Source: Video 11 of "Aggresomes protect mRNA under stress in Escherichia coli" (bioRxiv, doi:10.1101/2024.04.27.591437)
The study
The authors stress E. coli in ways that deplete ATP (arsenite, HokB toxin, starvation). Earlier work showed that ATP depletion triggers aggresomes, protein-rich membraneless condensates. Here they ask whether and how RNA is associated with them, using live imaging, RNA sequencing and modelling.

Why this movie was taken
It belongs to a set following individual transcripts, chosen from the RNA sequencing, in live cells treated with arsenite (2 mM in the related figure). Videos 9-11 cover dps, gmhA and gppA; from that order this is probably gppA, but the file does not say so. The transcript carries a tag of eight Pepper RNA aptamers, expressed from an arabinose-induced plasmid, and is made visible by the green dye HBC530, shown in cyan. The background strain carries the aggresome marker HslU-mCherry, but no second colour is seen in the frames checked. Single panel, one cell; the yellow dashed line marks the cell body. Structured illumination microscopy; 10 frames. Frame interval and scale are not given.

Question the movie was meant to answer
How is this transcript distributed inside the cell during arsenite exposure, and does that distribution change over time?

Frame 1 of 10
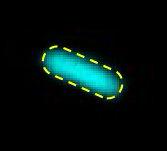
This E. coli cell holds its tagged transcript, probably *gppA*, spread through the cytoplasm, with no condensate evident. Arabinose drives transcription from a plasmid, and each RNA carries eight Pepper aptamers that make HBC530 fluoresce on binding, so the signal reports where tagged RNA accumulates, not whether it is translated. In growing E. coli, mRNAs are usually translated as they are made and degraded within minutes, largely by RNase E-dependent decay, so the local level reflects synthesis, movement and decay together.

Arsenite challenges this balance by depleting ATP. Earlier work showed that such depletion makes proteins condense into aggresomes; the test here is whether this transcript joins such bodies, which would appear as compact foci, or stays dispersed.

For now the HBC530 signal forms one continuous band along the cell, strongest along the long axis and fading toward the sides and poles. Much of that fading is expected from a rod that is thinner at its edges, so it need not mean exclusion. No discrete spot or polar cap stands out, although small or weak clusters could be hidden in so bright a pool. Without a visible HslU signal, I cannot tell whether aggresomes are already present, nor how long arsenite has acted.

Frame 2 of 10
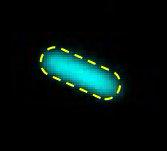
The cell keeps its tagged transcript dispersed through the cytoplasm over this interval. The HBC530 signal is still one continuous band filling the cell body, with similar brightness and no compact focus or polar cap, so the RNA pool has neither visibly condensed nor drained away.

A steady pool does not mean the molecules are still: individual RNAs could be moving and turning over while their overall distribution stays the same. Synthesis and decay may be roughly balanced, or both may have slowed, since transcription consumes nucleoside triphosphates and the RNA degradosome includes an ATP-dependent helicase, RhlB. With the frame interval unknown, too little time may simply have passed to tell these apart. So far the transcript gives no sign of joining an aggresome, but one step cannot exclude slow or partial recruitment.

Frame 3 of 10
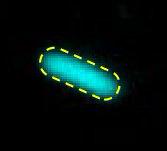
The transcript pool stays dispersed, with no visible change in the cell's handling of it. The HBC530 signal still runs unbroken from near one pole to the other, and the slight differences in brightness along it are no larger than those between earlier frames, so none marks a growing condensate.

The signal shows no gap anywhere along the cell, including the stretches that nucleoids normally occupy. In growing E. coli, polysomes tend to be excluded from the nucleoid and to gather at the poles and, once sister nucleoids separate, between them at mid-cell (PMC12187137). The even band could therefore mean that the tagged RNA is mostly in smaller, freer complexes that can enter the DNA-rich region. Strong signal at mid-cell alone would not show this, because in a cell with two nucleoids mid-cell is where polysomes collect, and signal from above and below the DNA could also mask partial exclusion. Decay fragments that keep folded Pepper aptamers could glow too, so the even signal does not prove that the full-length transcript is intact.

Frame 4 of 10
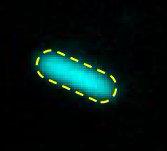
The cell still keeps its tagged transcript dispersed, with no sign of condensation. HBC530 signal along the axis is only about 2% stronger, by the same small amount in both halves of the cell, while a faint haze outside the cell rises as well. A rise shared with the empty surroundings points to added background light, a small focus change or image processing rather than new RNA, and only a lasting gain inside the cell would suggest continued synthesis or slower decay.

The even filling also bears on the opposite outcome. Aggresomes are reported as bodies about 300 nm across, often at the poles (PMC13386906), so a large one that shut this transcript out could leave a dim hole in the RNA pool. Neither hole nor focus is evident here. Either no large aggresome has formed yet, or any present is too small, or too similar to the surrounding cytoplasm in its RNA content, to stand out; only a hole that lost roughly half the local signal would be clear against such a smooth, blurred band.

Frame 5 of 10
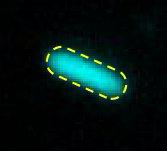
The cell still holds its tagged transcript dispersed, and nothing suggests RNA moving into a condensate. The whole cell has shifted by about a tenth of its length without turning, probably because it is loosely held or the field of view moved, and the HBC530 band moved with it, so this is not RNA transport inside the cytoplasm. The signal inside did not build further: one half is unchanged and the other about 3% weaker, while the haze around the cell grew again. Since the haze rises without the cell, the earlier small gain is more likely background than new transcription.

The even spread could persist for two reasons. The RNAs may still diffuse freely and lack interactions strong enough to hold them in an aggresome. Alternatively, they may be slowed in place: in metabolically inactive bacteria the cytoplasm behaves more like a glass-forming liquid that restrains large particles (PMC13707461), which might include RNA–protein complexes. These frames cannot separate the two, as both give the same picture; photobleaching recovery or single-RNA tracking could.

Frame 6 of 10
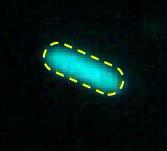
The cell still keeps its tagged transcript dispersed. The signal along its axis is unchanged even though the haze over the whole field is now the strongest so far, which again separates the haze from the RNA inside. The cell has shifted slightly without turning and the HBC530 band moved with it. The brightest stretch sits around mid-cell and fades gradually, with no sharp edge like that of a condensate.

Whatever energy stress the cell is under has not visibly gathered this RNA. Aggresomes are described as taking up long RNAs selectively (PMC13386906). If this is gppA, length alone is not an obvious reason for staying out: the Vibrio cholerae version is about 1.6 kb (PMC7552824), and the aptamer tag adds more. The transcript may instead be well covered by ribosomes, tightly folded, or short of the sequences or protein partners that hold an RNA in, but these are guesses that the frames do not test. The signal-filled length of the cell has stayed the same since frame 1 to within about 1%, which would fit growth arrest under arsenite, though it means little without a known interval.

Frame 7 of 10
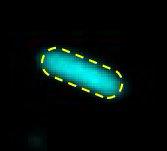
The cell's tagged transcript remains dispersed, and this interval brings no redistribution. The haze that had built up around the cell clears abruptly, yet the HBC530 signal inside is unchanged to within about 1% and still fades gradually from mid-cell toward both poles. The haze was therefore light from outside the cell or an effect of the display, and its loss is not RNA leaving the cytoplasm. The faint signal just beyond the poles probably reflects blur or the fit of the drawn outline.

Whether a steady pool tells us about RNA decay depends on time. Arsenite probably limits new supply, since arabinose enters E. coli through transporters that depend on the proton gradient or ATP, and transcription itself consumes nucleotides. If the frames so far span many minutes, slow decay would be likely: E. coli stabilises much of its mRNA under carbon starvation (PMC7380570), and in fluoride-treated, ATP-depleted cells two tested mRNAs rose from half-lives of about 3–5 min to more than 16 min (PMC10100675). If they span less than an mRNA lifetime, the steadiness says nothing about decay. Plasmid expression adds a caveat: with so many copies in the cytoplasm, a small fraction held in an aggresome could be hidden.

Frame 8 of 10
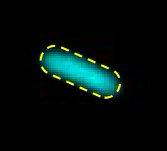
The cell's tagged transcript stays dispersed, but the HBC530 signal is weaker along the whole cell. Mid-cell falls by about 9% and the flanks and pole ends by more, and no stretch gains what the others lost, so this is not RNA gathering into a condensate.

The loss is close to the same amount everywhere, rather than the same fraction everywhere. RNA decay, or bleaching of the aptamer–dye complexes, acting evenly on a dispersed pool should remove the same fraction from thick mid-cell and thin edges, unless the display flattens the brightest part. The faint haze beyond the poles has faded too. A small change of focus, background or display level therefore fits better, although a real fall in RNA, if decay now outpaces a reduced supply, cannot be excluded from one dimmer frame.

RNA strongly held inside an aggresome should survive such a dimming as a bright spot against weaker cytoplasm. No such focus appears, but the dimming is too small to reveal a minor trapped fraction.

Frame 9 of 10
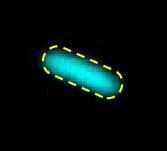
The cell's tagged transcript is still dispersed, and most of the last dimming has reversed. HBC530 signal along the axis is back to its former level as one broad band with no focus or polar cap, while the flanks recover only in part, leaving the whole-cell signal about 3% below where it stood before the dip. Progressive RNA decay or permanent bleaching would not recover like this, so most of the dip was probably a fluctuation in focus, display or reconstruction. A burst of new transcription could also brighten the pool, but a recovery to almost the same level and pattern makes that less likely.

If this transcript is as dispersed as it looks, most copies remain in the bulk cytoplasm, where ribosomes and RNases could in principle reach them. Aggresomes are described as tending to exclude some negatively charged ribonucleases (PMC13386906), so any protection they give would cover few of these copies, though the movie does not measure stability or translation.

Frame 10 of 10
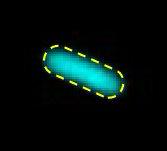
The cell ends the movie with its tagged transcript still dispersed: the HBC530 signal remains one continuous band, brightest around mid-cell, with no focus or polar cap. It is about 3% dimmer along the axis than in the last frame, and the whole-cell signal sits some 3–6% below frames 1–7. That is far smaller than the dip in frame 8, and too small to show decay; slight bleaching or focus would do the same.

Across all ten frames, then, arsenite exposure does not visibly gather this RNA. In companion movies of other transcripts from this study, the RNA starts spread in the same way but ends packed at one or both poles beside or over HslU, with the rest of the cell nearly empty. Nothing of that kind happens here, so the method can show strong recruitment, and the tag and dye alone do not force this RNA to condense. What this transcript lacks, whether sequence, structure, translation state or abundance, the movie does not say.

Two limits remain. Without HslU signal, an unrecruited transcript cannot be told from a cell lacking aggresomes, and without an aptamer-free control, some of the glow could be nonspecific dye fluorescence.

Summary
This E. coli cell makes a tagged transcript, probably *gppA*, from an arabinose-induced plasmid. Eight Pepper aptamers per RNA make HBC530 fluoresce, so the signal reports where tagged RNA lies, though not whether it is intact or translated. Arsenite depletes ATP, which in earlier work made proteins condense into aggresomes. An RNA strongly recruited to them should gather into compact foci.

The cell shows no such gathering. In frame 1 the RNA already fills the cytoplasm as one continuous band, fading toward the flanks and poles, much as expected from a rod's thickness. It stays so, with the signal along the cell axis steady to about 2%, through frames 1–7 while the cell shifts without turning. A haze around the cell builds over frames 4–6 and clears in frame 7 without changing the RNA signal inside, so it is background rather than RNA leaving the cell. In frame 8 the signal falls by a similar amount everywhere, about 9% at mid-cell, and in frame 9 it recovers fully along the axis and partly at the flanks; focus, background or display explains this better than decay. Frame 10 is a few per cent below the start. The signal-filled length changes by no more than about 1%. Real times are unknown because the frame interval is not given.

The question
The transcript is distributed diffusely through the cytoplasm, and that distribution does not visibly change. All ten frames show this; frames 1, 6 and 10 make the clearest comparison, with the same continuous band and no focus, polar cap or clear dim hole. In companion movies of other transcripts (Videos 5 and 6), a similarly even pool collapses into polar foci with HslU and the rest of the cell empties, so strong recruitment would have been obvious here. The cells in Videos 9 and 10 look diffuse like this one.

The movie answers clearly for strong redistribution in this one cell, but only partly for aggresome recruitment. Without HslU signal, I cannot tell whether aggresomes were present. The band is shown near the top of the display range along the axis, so a modest bright spot at mid-cell could be flattened, and a small recruited fraction could be hidden. Slow recruitment after the movie, or arsenite effects before it, cannot be excluded without known timing. The transcript's identity is inferred from video order.

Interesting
1. The RNA signal runs along the cell with no gap where nucleoids normally lie (all frames). The RNA may be in complexes small enough to enter the DNA, or stress may have altered nucleoid compaction. Mid-cell signal alone does not show this, because polysomes also collect between separated sister nucleoids (PMC12187137). Confidence is low, because out-of-focus signal could fill a gap. Imaging a DNA marker in the same cells, with optical sections, would test this.

2. No clear dim hole appears in the pool. If a large aggresome is present, it does not exclude most of this RNA; equally, there may be none. A hole about 300 nm wide, the reported aggresome size (PMC13386906), would need to lose roughly half the local signal to stand out. Confidence is moderate for the absence of so deep a hole and low for its cause. Simultaneous HslU-mCherry imaging would allow the RNA level inside and outside an aggresome to be compared.

3. The even pool persists, but its molecules may be diffusing freely or slowed in an energy-depleted cytoplasm. The frames cannot separate these. The study reports that transcripts which do join aggresomes still move, at mean diffusion coefficients of 0.43–0.84 µm²/s after 30 minutes of arsenite; the same tracking of this diffuse one, with and without arsenite, would show whether it moves faster. An aptamer-free control should first show how much signal is RNA-specific.

